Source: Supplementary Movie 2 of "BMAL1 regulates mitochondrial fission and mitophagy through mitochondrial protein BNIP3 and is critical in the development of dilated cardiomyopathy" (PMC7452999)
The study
The authors knock out BMAL1 in H7 human embryonic stem cells with CRISPR/Cas9 nickase, differentiate the cells into cardiomyocytes, and compare them with wild-type cells; they also study Bmal1 knockout mice.

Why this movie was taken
It documents the living knockout cardiomyocytes in culture at day 35 after the start of differentiation, as the partner of a wild-type movie (Movie 1). Single panel showing a field of a dense culture, apparently by plain transmitted light; no fluorescent marker is described, so colours report nothing specific. No drug treatment is mentioned. No scale bar, clock or frame interval is given; the file has 741 frames, of which about 337 are distinct.

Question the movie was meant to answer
Do the knockout cells contract spontaneously in culture, and if so, with what timing, compared with wild type?

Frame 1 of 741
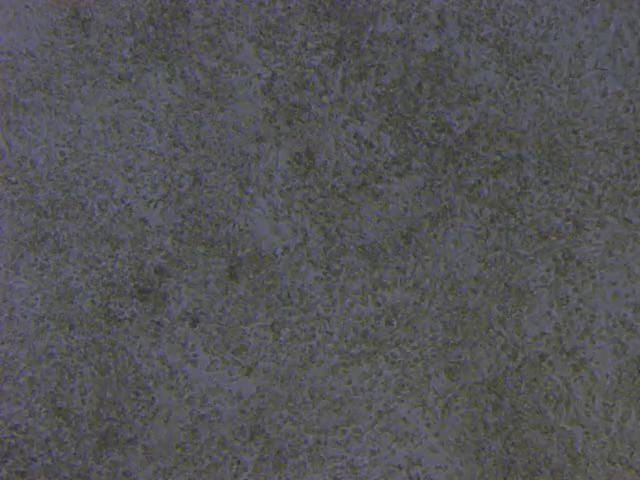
This culture is a crowded, continuous sheet of human cardiomyocytes derived from stem cells, reportedly lacking BMAL1, although nothing in the image itself verifies the genotype. The cells are packed edge to edge with few clear gaps, and the denser patches are probably places where they pile up or lie thicker; individual borders and sarcomeres cannot be resolved.

Cardiomyocytes made this way usually beat without a nerve or stimulus. In other work, their immature membranes drift toward threshold because the stabilising potassium current IK1 is weak, helped by HCN current and calcium leaking from internal stores. Each action potential opens L-type calcium channels, ryanodine receptors release more calcium, and calcium binding to troponin lets myosin pull on actin. Gap junctions pass the excitation on, so a connected sheet can twitch together, and SERCA then clears the calcium so that it relaxes.

BMAL1 pairs with CLOCK to drive rhythmic transcription, including genes for metabolism and, in mouse heart, ion channels. Its loss could therefore alter pacing, force or energy supply without removing the contractile machinery. The test is whether this sheet shortens and recoils repeatedly, and how regularly. One frame cannot tell rest from contraction, so this serves as the reference position.

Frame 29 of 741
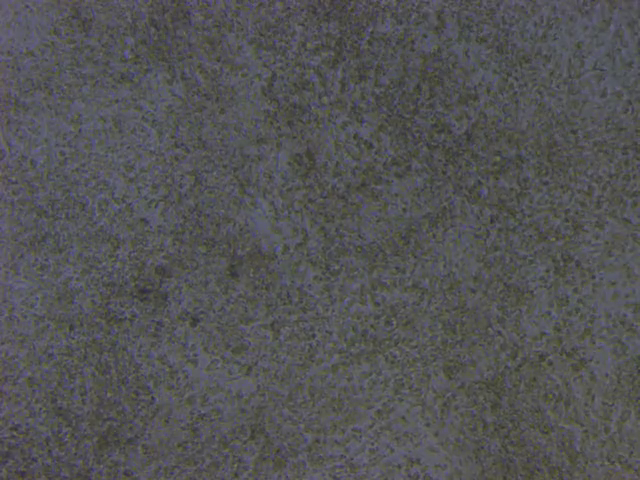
The sheet makes its first visible beat, at the end of this interval. It rests through about frame 15. Cells at the field margin beyond the largest dark clump are then drawn outward (frames 17–23), and from frame 25 the whole sheet shortens, so that by frame 29 cells on every side are pulled in toward the thin pale patch. The pull is small: the distance between cells on opposite sides of the patch falls by less than 1%. It is nevertheless convergent and spans the field, which stage drift and compression would not produce.

The most likely cause is an action potential spreading from cell to cell, letting in calcium and setting myosin pulling on actin throughout the sheet. The margin moves first, probably because cells just outside the field contract earlier and tug on it, so excitation may arrive from that side. Neither voltage nor calcium is reported here. Spontaneous contraction is therefore present in these reportedly knockout cells; its rhythm needs more beats.

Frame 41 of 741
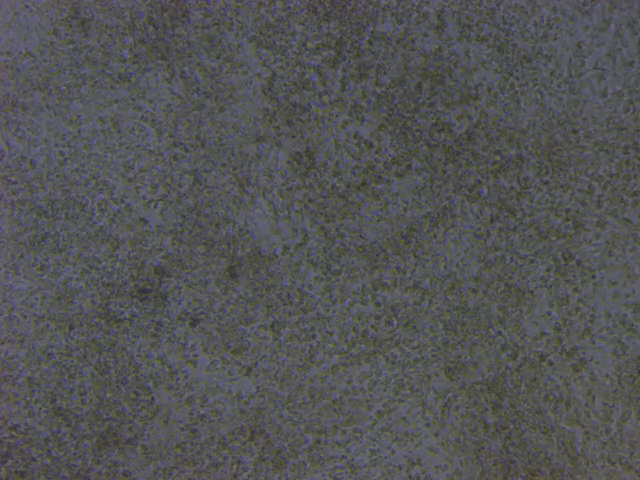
The sheet relaxes from its first beat. The cells stay pulled in toward the thin patch until about frame 33, then slip back outward and lie close to their resting positions by frame 37. Such a return within a few frames, over the whole field, is the recoil expected as SERCA and the sodium-calcium exchanger clear calcium, cross-bridges detach and the stretched attachments spring back. None of those steps is measured here.

The rest is brief. At frame 41 the cells at the margin beyond the largest dark clump are again drawn outward, while the rest of the sheet stays nearly still. The same margin movement came just before the first beat, so a second excitation is probably already under way in tissue outside the field.

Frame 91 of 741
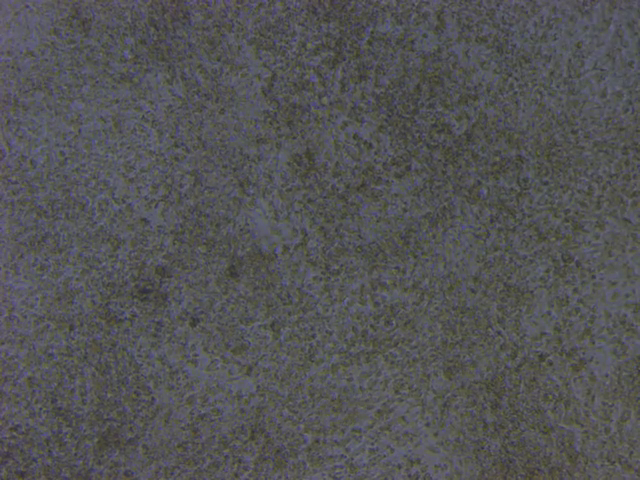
The knockout-labelled sheet beats twice more, with a smaller, local beat in between. A second whole-sheet contraction follows the margin pull, converging on the thin patch from about frame 45, peaking near 49 and relaxing by about 59. At frames 65–71 only a group of cells on the far side of the ring-shaped cell from the thin patch moves. These cells shift away from the patch and return, while the upper sheet stays still. From frame 87 the whole sheet contracts again and is at its peak at frame 91.

The local beat shows that part of this culture can contract without the rest following. Excitation there probably failed to spread, either because coupling to the main sheet is weak or because too few cells fired to drive so many neighbours. The main beats are about 20 and then 42 frames apart, so the spacing is already uneven. At ordinary playback speed these would be roughly 0.7 and 1.4 seconds.

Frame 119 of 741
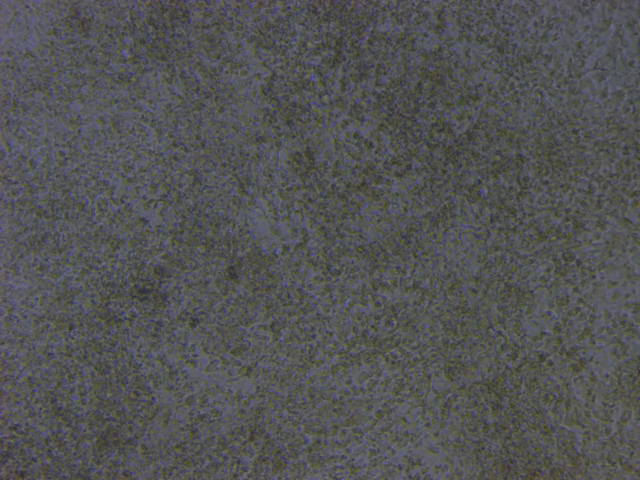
The sheet completes its third beat and then rests. The cells remain pulled in toward the thin patch through frame 99 and are back in their resting positions at frame 101. Several frames here are nearly repeats, so this apparently long contraction and sudden release cannot be used to time relaxation.

As the sheet relaxes, cells at the margin beyond the largest dark clump are drawn outward once more, until about frame 107, but this time no whole-sheet beat follows. Tissue outside the field may therefore have fired again without the impulse entering the sheet, perhaps because it arrived while the cells were still recovering excitability. From frame 109 to 119 nothing moves. The resting cells are then in diastole, their calcium probably low again, and the regular two- or three-beat run seen so far has paused.

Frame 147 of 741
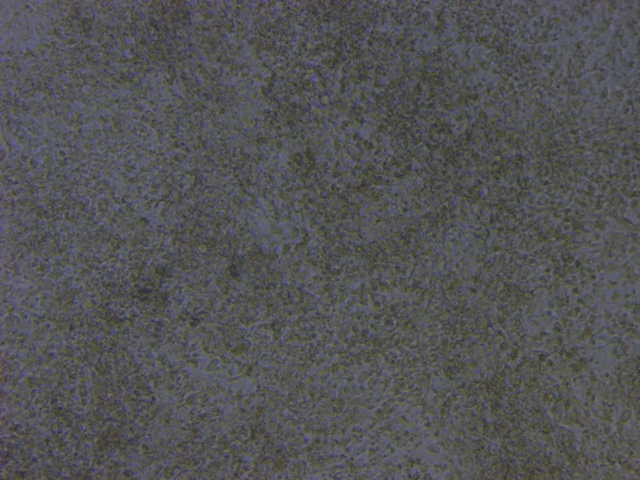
The sheet ends its pause with a fourth whole-sheet beat, after another local beat has failed to spread. At frames 125–131 the group beyond the ring-shaped cell contracts alone, peaking near 129 and shifting by more than in a full beat, while the upper sheet keeps still. This comes nearly 40 frames after the last whole-sheet beat. The sheet has previously beaten again after only about 20 frames, so leftover refractoriness is an unlikely reason for the failure. A poor electrical connection, or a small source facing a large load of resting cells, fits better.

At frame 141 the margin beyond the largest dark clump is drawn outward. The adjoining sheet follows, then the cells above the thin patch at 143, and those on the opposite side at 145; the pull is maximal at 145–147. That order suggests excitation crossing the field from the margin, although cells may also be dragged passively by their neighbours.

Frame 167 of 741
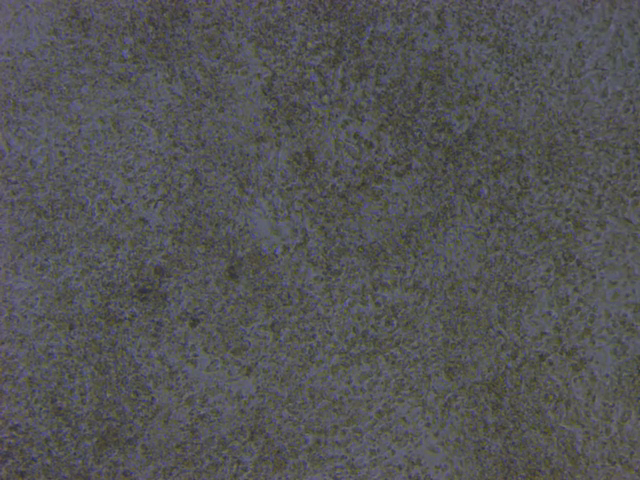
The sheet relaxes from its fourth beat and comes to rest. Cells around the thin patch stay pulled in until about frame 151 and have recoiled across the whole field by frame 157, not only next to the patch. This fits calcium being cleared and cross-bridges detaching everywhere at once, with the elastic sheet drawing its cells apart again.

The margin beyond the largest dark clump is drawn outward at frames 155–161 and then returns, with no contraction of the sheet. This repeats what followed the third beat, about 18 frames after the previous margin pull. Tissue beyond the field probably fires again too early, or too weakly, to re-excite the sheet. From frame 163 all parts of the field are still, as in diastole.

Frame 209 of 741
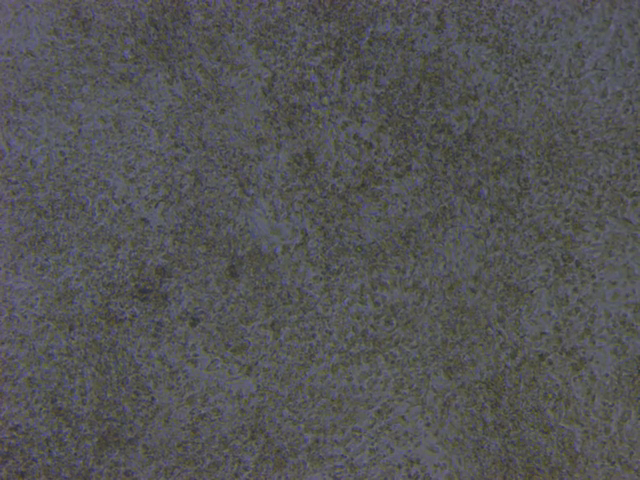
The sheet rests through a long diastole and then makes its fifth whole-sheet beat. No part of the field contracts from about frame 163 to 201, not even the group beyond the ring-shaped cell. At frame 203 that group and the field margin on the opposite side are both drawn outward. By 207–209 the sheet has shortened, and cells from all sides, including the far group, are pulled back in toward the thin patch.

The two groups move so nearly together that their order, and hence which one triggered the beat, cannot be told. This beat comes about 62 frames after the last, against earlier gaps of about 20, 42 and 54, so pacing is plainly irregular. The pause could reflect slow diastolic depolarisation at the pacing site, or impulses that fired and failed to enter; the absence of any local beat here gives slightly more weight to a pacemaker that paused.

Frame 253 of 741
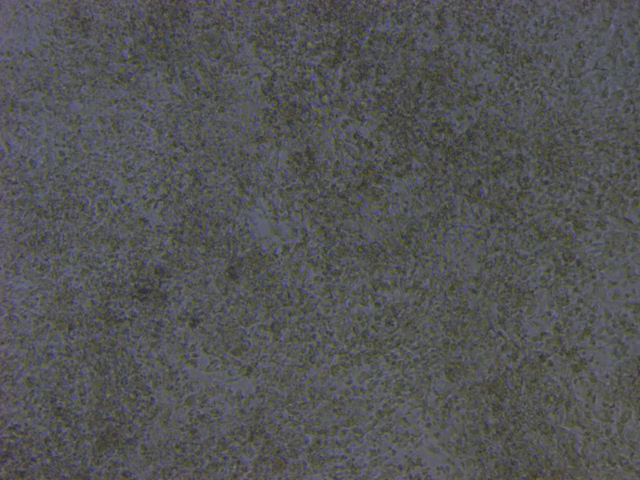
The sheet relaxes from its fifth beat, makes a sixth, and is about to make another. The cells are held inward until frame 215 and released by 217; repeated frames again blur that timing. At frames 225–227 the far group and the opposite margin are drawn outward, the whole sheet contracts toward the thin patch at 229–233, and it relaxes more gradually, over roughly the next six to eight frames. This gap is only about 22 frames, so the cells can recover and fire again soon after a long pause.

That quick recovery argues that the preceding pause was not due to exhausted contractile machinery: calcium stores and myofilaments were ready for another full-sized pull. By frame 253 the far group and the margin are moving outward again while the centre has barely started, which matches the opening of the two latest beats.

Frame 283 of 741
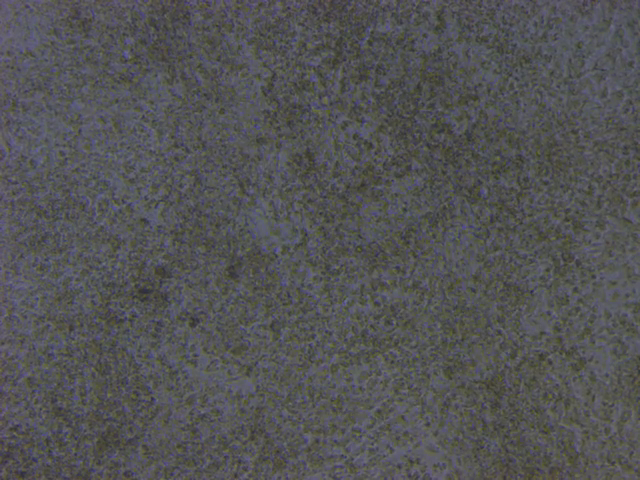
The sheet is now beating in a run, with its seventh whole-sheet contraction and the rise of its eighth in this interval. Cells converge on the thin patch from frame 255, peak at 257–261 and recoil by about 269. At frames 275–279 the group beyond the ring-shaped cell and the opposite margin are drawn outward, and from 281 the main sheet shortens again, approaching its maximum at 283.

The far group first moves away from the patch and is then drawn back toward it within a few frames. It probably contracts on its own first and is overpowered when the larger sheet shortens. The last three gaps are all about 22–28 frames, near one second at ordinary playback speed, so a fairly steady pacemaker can drive this sheet for several beats. Irregularity therefore lies less in each beat than in the pauses that break up such runs.

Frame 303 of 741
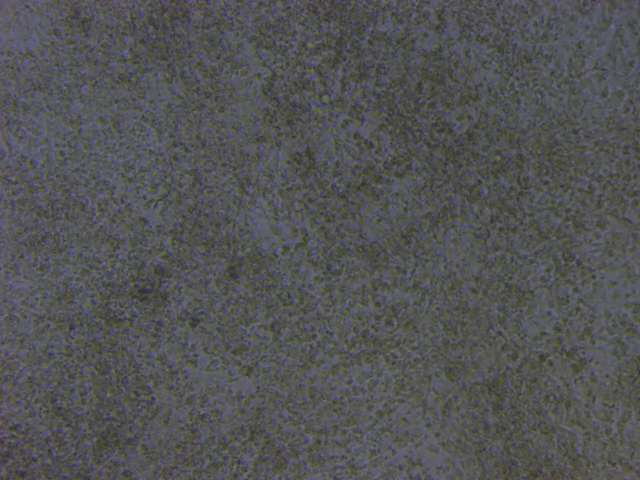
The sheet finishes its eighth beat, and the run stops. The contraction peaks at about frame 285, and the cells recoil from around the thin patch by about 293. The margin beyond the largest dark clump is then drawn outward at 295–301, but the sheet does not follow, as after the third and fourth beats.

By frame 303 a different part of the culture is active: the group beyond the ring-shaped cell starts to shift away from the patch while the main sheet stays at rest. Tissue at both sides of the field is therefore still able to contract while the centre is quiet. That makes failed spread into the sheet a better explanation for this silence than a loss of all pacemaking, although electrical recording would be needed to see the impulses themselves.

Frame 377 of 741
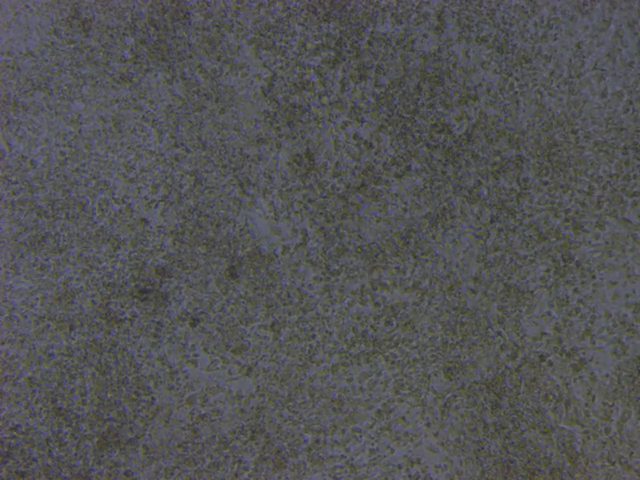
Two local beats fail to spread before the sheet recovers its own rhythm. The group beyond the ring-shaped cell contracts alone at frames 303–311 and again at 327–337, about 26 frames apart, while the upper sheet does not move. The whole sheet then contracts at 351–361, peaking near 355, some 70 frames after its last beat, and a tenth beat is near its peak at frame 377. Both full beats begin with an outward pull at the margin beyond the largest dark clump.

The far group thus keeps a pace similar to the sheet's own during its runs, yet its impulses apparently stay local. In cardiac tissue, a small pacing group can fail to drive a large resting neighbour because the neighbour draws off its depolarising current, the source–sink mismatch tested with engineered pacemaker tissue (PMC6864514). Weak gap-junction coupling or intervening non-muscle cells could do the same. These are guesses here; what the cells show is two centres of contraction that are not reliably linked.

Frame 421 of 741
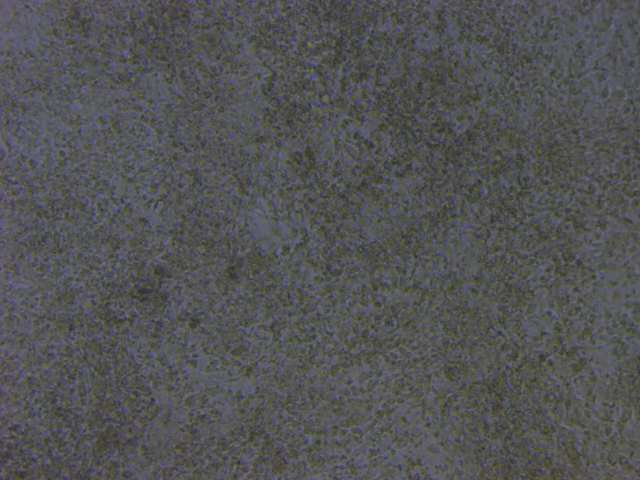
The sheet relaxes from its tenth beat, rests, and begins to be excited again at the end of this interval. Cells stay pulled in toward the thin patch until about frame 381 and have recoiled by about 387. From then to frame 415 the field is still, with no local beat in the group beyond the ring-shaped cell, so the cells are in diastole.

At frames 417–419 the margin beyond the largest dark clump is drawn outward, and by 421 the neighbouring part of the sheet has just started to move. Because this outward pull has opened the preceding beats, another contraction is likely. The last gap was about 23 frames and this rest has already lasted longer, so the run of closely spaced beats has broken again after only two.

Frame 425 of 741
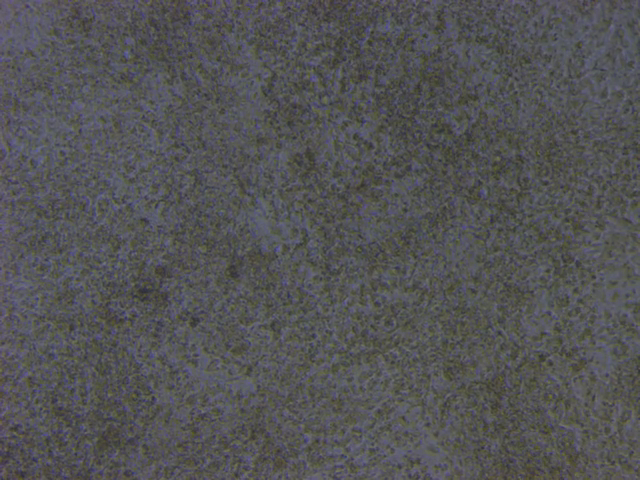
The sheet contracts for the eleventh time. In these few frames the cells move steadily inward toward the thin patch: barely displaced at frame 421, strongly at 423 and close to maximum at 425. The cells above the patch and those below it move toward each other, so this is shortening and not a change of image sharpness alone.

A rise this fast fits calcium released together across a coupled sheet, followed at once by cross-bridge force. At ordinary playback speed it takes little more than a tenth of a second. Cells at the margin beyond the largest dark clump, which had been pulled outward at 421, are now drawn inward with the rest, as the main sheet overtakes the tissue tugging on it from outside.

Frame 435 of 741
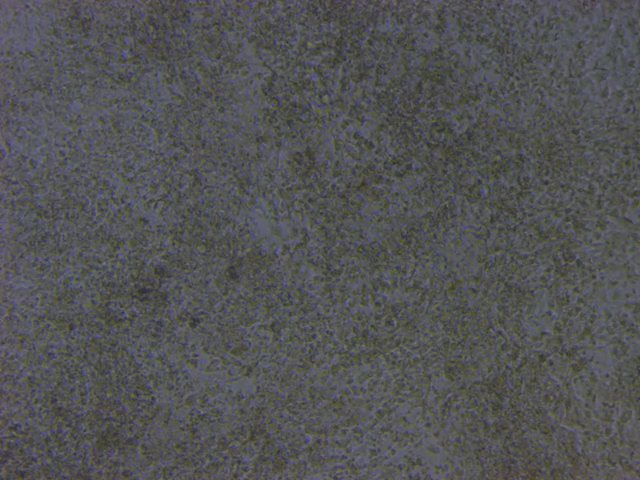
The sheet relaxes from its eleventh beat. Cells are still pulled strongly toward the thin patch at frames 427–429, have slipped about halfway back by 431, and are near their resting positions by 435. With the rise seen up to 425, this gives a complete twitch: fast shortening over about four frames and recoil over about eight, or roughly 0.4 seconds at ordinary playback speed.

That duration would be plausible for a stem cell-derived cardiomyocyte twitch, so the file may play near real time, although no clock confirms it. Relaxation is prompt, so calcium removal and cross-bridge detachment are not obviously delayed in this beat. At 433–435 the margin beyond the largest dark clump is drawn slightly outward again as the sheet recovers, without yet causing another contraction.

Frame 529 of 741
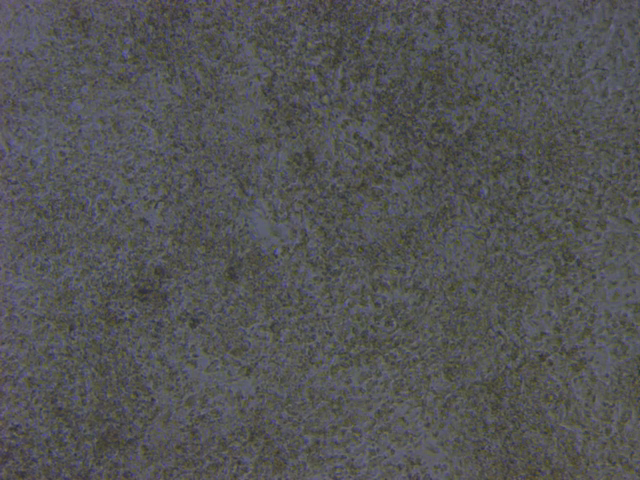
The sheet beats once early in this interval, rests for a long time, and is contracting again at the end. The twelfth whole-sheet beat rises from frame 455, peaks near 459 and has relaxed by about 469. The margin pull at 435 led to no beat, and a further margin pull at about 469–473 also fails to bring the sheet with it. From about 477 to 523 no part of the field contracts. The margin is drawn outward at 525, and by frame 529 the centre of the sheet is already shortening.

This pause, a little over 70 frames between peaks, is the longest so far, and the far group beyond the ring-shaped cell is silent throughout. Failed spread alone would leave local beats visible somewhere in the field, so here the pacing cells may themselves have slowed or stopped for a time. Their membrane potential is not reported, so this remains a guess.

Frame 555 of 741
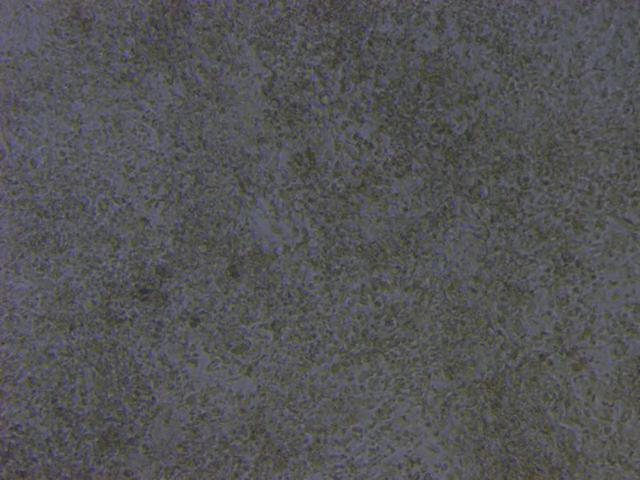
The sheet resumes a run of beats. The contraction that began just before frame 529 peaks at 531–533, with cells drawn in to the thin patch from all sides, and relaxes by about 541. The margin beyond the largest dark clump is pulled outward at 547–549, and the next whole-sheet contraction is at its peak by frame 555, about 24 frames later. These are the thirteenth and fourteenth beats.

The field of movement is almost the same in both, which implies that the same connected cells are recruited each time. The force of the beat is not obviously reduced after the long pause or by the quick repeat. The irregularity therefore lies mainly in when the sheet is excited, not in how many of its cells answer.

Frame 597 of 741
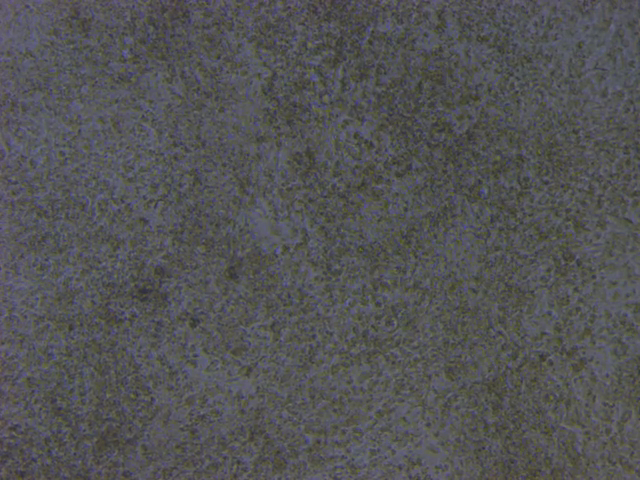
The run continues with a fifteenth whole-sheet beat, and a further one is about to start. The sheet relaxes from the contraction at frame 555 by about 561–565. The margin beyond the largest dark clump is drawn outward at 571–573, the adjoining sheet follows at 573, the centre at 575 and the cells beyond it at 577. The peak is held to 581, partly because frames repeat, and the cells have mostly recoiled by 585–593. At 595–597 the margin pulls outward again.

The stepwise order across the field, seen before at frames 141–145, supports excitation that enters from the margin and spreads. A crossing over several frames would be slow for well-coupled cardiac muscle if the file plays near real time, but mechanical tugging between cells also shapes this order. Gaps of about 23–24 frames show the steady pace the sheet can keep while it is being driven.

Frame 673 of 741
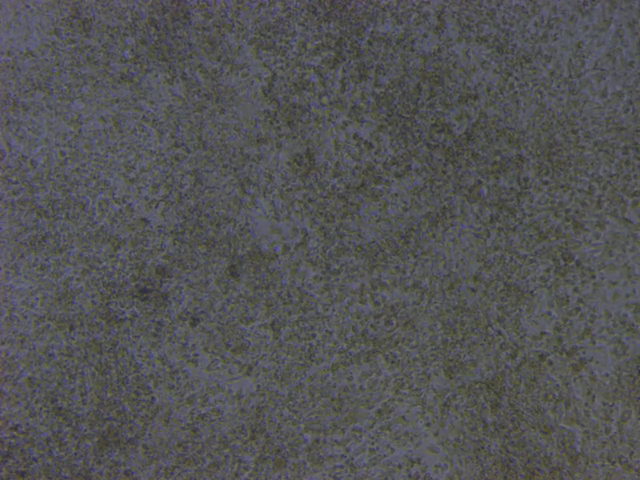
The sheet beats, pauses while the far group beats alone, and is contracting again at the end. A sixteenth whole-sheet beat peaks at frame 603 and recoils by about 613, closing a run of four. The margin beyond the largest dark clump is drawn slightly outward at 613–615 without a beat. The group beyond the ring-shaped cell then contracts by itself at about 631–641 and again at 659–665, while the upper sheet stays still. From 667 the margin moves outward, and the whole sheet follows, reaching its maximum at 673.

The far group fires more than 30 frames after the last full beat, when the sheet should be excitable, and still fails to recruit it. The full beat at 673 comes soon after a local one but is preceded by the margin pull, so the margin side remains its likelier source. Local block between these two groups best explains why so much contraction in this field stays uncoordinated.

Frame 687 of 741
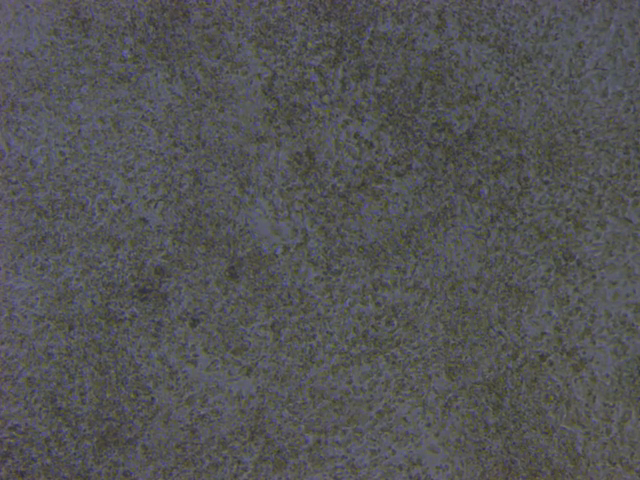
The sheet relaxes from its seventeenth beat and is starting to be excited again. Cells all around the thin patch remain pulled in at frames 673–677, then slip outward and are close to rest by about 685. The recoil involves the entire field and takes roughly ten frames, about a third of a second at ordinary playback speed, similar to the relaxation followed at 425–435.

At frames 685–687 the margin beyond the largest dark clump is drawn outward, and the group beyond the ring-shaped cell begins to shift away from the patch. The sheet itself has only just recovered. Another full beat now would be among the earliest in the movie, with little time for the calcium release channels and membrane currents to recover.

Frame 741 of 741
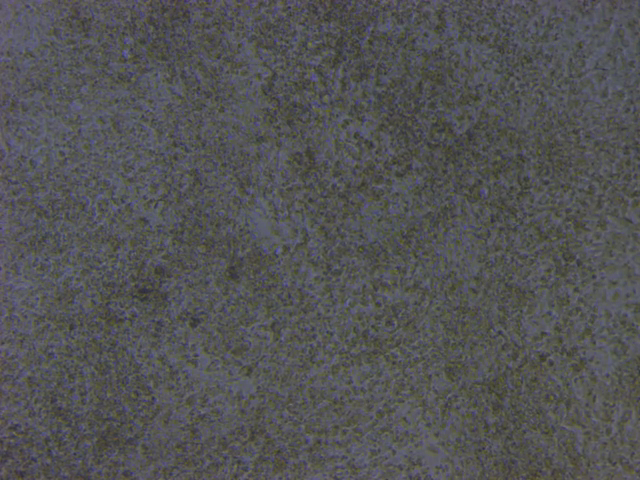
The sheet makes an eighteenth whole-sheet beat early in this interval, and then only the far group contracts. The beat peaks at frames 691–693, just 18 frames after the last, and is full-sized, so the cells had recovered enough calcium release and excitability. It relaxes by about 701. At 715–721 the group beyond the ring-shaped cell contracts alone and the upper sheet does not follow. The field is then quiet until frames 739–741, when the margin beyond the largest dark clump starts to move outward; the movie stops before it is clear whether a beat follows.

Across the movie the sheet has beaten at gaps from 18 to about 73 frames, with seven far-group beats that did not spread. These reportedly BMAL1-deficient cells therefore beat spontaneously and forcefully enough to move the whole sheet, but at irregular times and with unreliable spread. Attributing that to BMAL1 loss needs the wild-type movie and replicate fields.

